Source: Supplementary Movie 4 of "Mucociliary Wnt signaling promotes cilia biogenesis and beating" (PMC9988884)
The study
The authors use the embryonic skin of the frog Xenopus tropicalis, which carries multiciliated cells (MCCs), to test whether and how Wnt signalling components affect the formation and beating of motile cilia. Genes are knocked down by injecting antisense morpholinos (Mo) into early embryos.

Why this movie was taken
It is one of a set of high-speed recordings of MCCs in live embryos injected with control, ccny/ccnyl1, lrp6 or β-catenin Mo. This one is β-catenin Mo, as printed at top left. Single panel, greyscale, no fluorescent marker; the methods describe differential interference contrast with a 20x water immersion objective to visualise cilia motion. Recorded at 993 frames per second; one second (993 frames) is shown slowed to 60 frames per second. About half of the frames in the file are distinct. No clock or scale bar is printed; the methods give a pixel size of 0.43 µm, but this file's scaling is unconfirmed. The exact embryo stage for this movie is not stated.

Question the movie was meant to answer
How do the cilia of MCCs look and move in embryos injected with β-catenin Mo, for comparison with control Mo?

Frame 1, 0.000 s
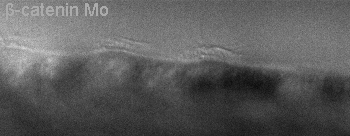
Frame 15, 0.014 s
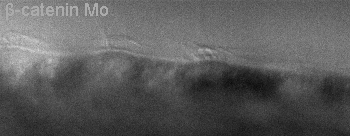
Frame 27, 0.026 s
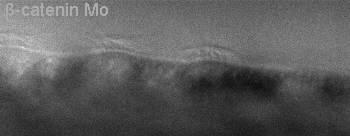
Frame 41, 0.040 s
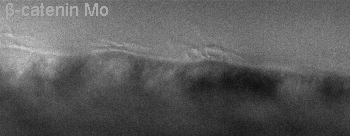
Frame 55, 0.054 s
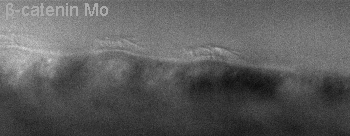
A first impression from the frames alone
Ciliation, stroke asymmetry and rhythm are retained under β-catenin Mo. Seen: at least two, probably three, multiciliated cells carry full tufts that beat with a fast rightward extended stroke and a slow low return for the whole second, at about 18-22 Hz. From the notes: the companion control repeats at roughly 16-19 Hz, while the lrp6 and ccny/ccnyl1 recordings show weak or partly irregular motion. Established: Wnt/β-catenin has been linked to foxj1 expression and ciliation in Xenopus skin, so loss of cilia was a plausible outcome. Inference: if knockdown was effective here, an Lrp6/cyclin Y input that bypasses β-catenin may control motility. Partial depletion or uninjected (mosaic) cells explain the result equally well.

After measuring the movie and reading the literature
Cilia still beat well after β-catenin knockdown
In skin of one frog embryo injected to reduce β-catenin, all three ciliated cells in view beat rhythmically and in one direction much as control cells do, which the paper itself reports and uses to argue for a mostly β-catenin-independent Wnt route.

The clip cannot test the cause: β-catenin and foxj1 were not measured in the filmed cells, and there is one β-catenin movie. What it shows is motion.

Three of three tufts beat rhythmically, at about 19.9, 21 and 17.9 Hz, 18-35 times the noise, while background regions are flat. Autocorrelation agrees, and frames are distinct. Control-morpholino cells beat at 15.5-18 Hz and buffer-treated cells at 18-19 Hz, so I claim no speeding.

The stroke has direction. The low return goes left in 8 of 8 time blocks in all three tufts, and right in 8 of 8 in both control-morpholino tufts. A free particle is carried right here and left in the control. The opposite, upright stroke was harder to show. A speed-filtered test gave rightward tips in 8/8, 5/8 and 2/8 blocks, the last against the claim. A second test, limited to strong upright signals, gave rightward motion in all three tufts (z 2.8-4.9), and three swings seen by eye in the right tuft go right, each lasting about 2-4 ms. I accept the asymmetry, but its timing was not tracked per cilium.

In the ccny/l1 movie none of three tufts has a beat peak. In the lrp6 movie two tufts of short stubs flicker at 28-36 Hz without consistent direction; one is as periodic as the β-catenin cells (autocorrelation 0.47), so "irregular" is not quite right.

The paper reports the finding. It cites this movie for minor differences in gliding and beating, plots normal gliding (P=0.52) and a small significant cilia defect, shows more MCCs after β-catenin knockdown (P=0.0045), and calls the requirement mostly β-catenin-independent. Beat frequency for this morpholino is not plotted in what I viewed; Fig. 4f covers WNT3A treatments.

The interpretation is partly supported. A β-catenin-bypassing route is the authors' conclusion and the likeliest reading, resting on their rescues. Partial depletion remains the main rival: axial defects do not prove loss in ciliated cells, foxj1 is shown only for control and ccny/l1 embryos, and other work ties Wnt/β-catenin to foxj1. The first reader gave mosaic escape equal weight; that is too much, because each blastomere was injected and gliding of 40 embryos is spared.

Verdict: real, already in the source paper; the residue is descriptive, from one embryo per condition.

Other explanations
1. Partial depletion leaves enough β-catenin for foxj1 and ciliation. For: a Mo need not remove all protein; the paper finds mild cilia defects; no β-catenin or foxj1 measurement in β-catenin morphants was found. Against: severe axial defects also after animal injection and a changed MCC fraction, though neither proves full loss in MCCs. About 0.2.
2. Filmed cells escaped the Mo. For: no lineage dye. Against: animal injection into each blastomere, 3 of 3 neighbouring tufts beat, whole-embryo gliding spared. About 0.05.
3. Choice of clip. For: one clip, and about 22% of MCCs scored defective by eye from Fig. 1f. Against: gliding of 40 embryos agrees. About 0.05 as the whole explanation.
4. Movie artefact. Excluded for repeated frames and background rhythm.
5. β-catenin loss speeds beating. Not supported: buffer control reaches 18.9 Hz, one embryo each, temperature and stage unknown.

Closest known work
PMC9988884 (source, opened) is nearest: same movie, same result, same interpretation, plus gliding and immunostaining. Left as new: only the beat frequency and direction measured here in 3 tufts.
PMC4510371 (opened): X. laevis, ATP4a-dependent Wnt/β-catenin needed for foxj1 and ciliation, β-catenin DNA rescue; cites Dev. Biol. 2015 (not opened) for the epidermis. Differs: mainly other tissues, no beating in β-catenin morphants.
PMC4728341 (not opened): zebrafish Wnt/β-catenin drives foxj1a in Kupffer's vesicle.
PMC7952446 (not opened): primary cilia formation does not rely on WNT/β-catenin; other cilium type.
PMC4874687 (opened): Ccny/Ccnyl1 in mammary stem cells; no match for cilia or sperm.

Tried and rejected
Left tuft 41 Hz peak rejected as harmonic. ccny/l1 autocorrelation "49.6 Hz" is the shortest allowed lag, not a beat. Speed-filtered tip test failed to show the rightward stroke in the right tuft (2/8 blocks) and was indecisive in the middle one (5/8); the upright-signal test and eye check supported it, but came second. Some low-height indices were also against (+0.12 left h6; +0.15 middle and right h9), while time blocks over pooled heights were consistent. Faster-than-control rejected. Searches gave no independent β-catenin Mo beat measurement.

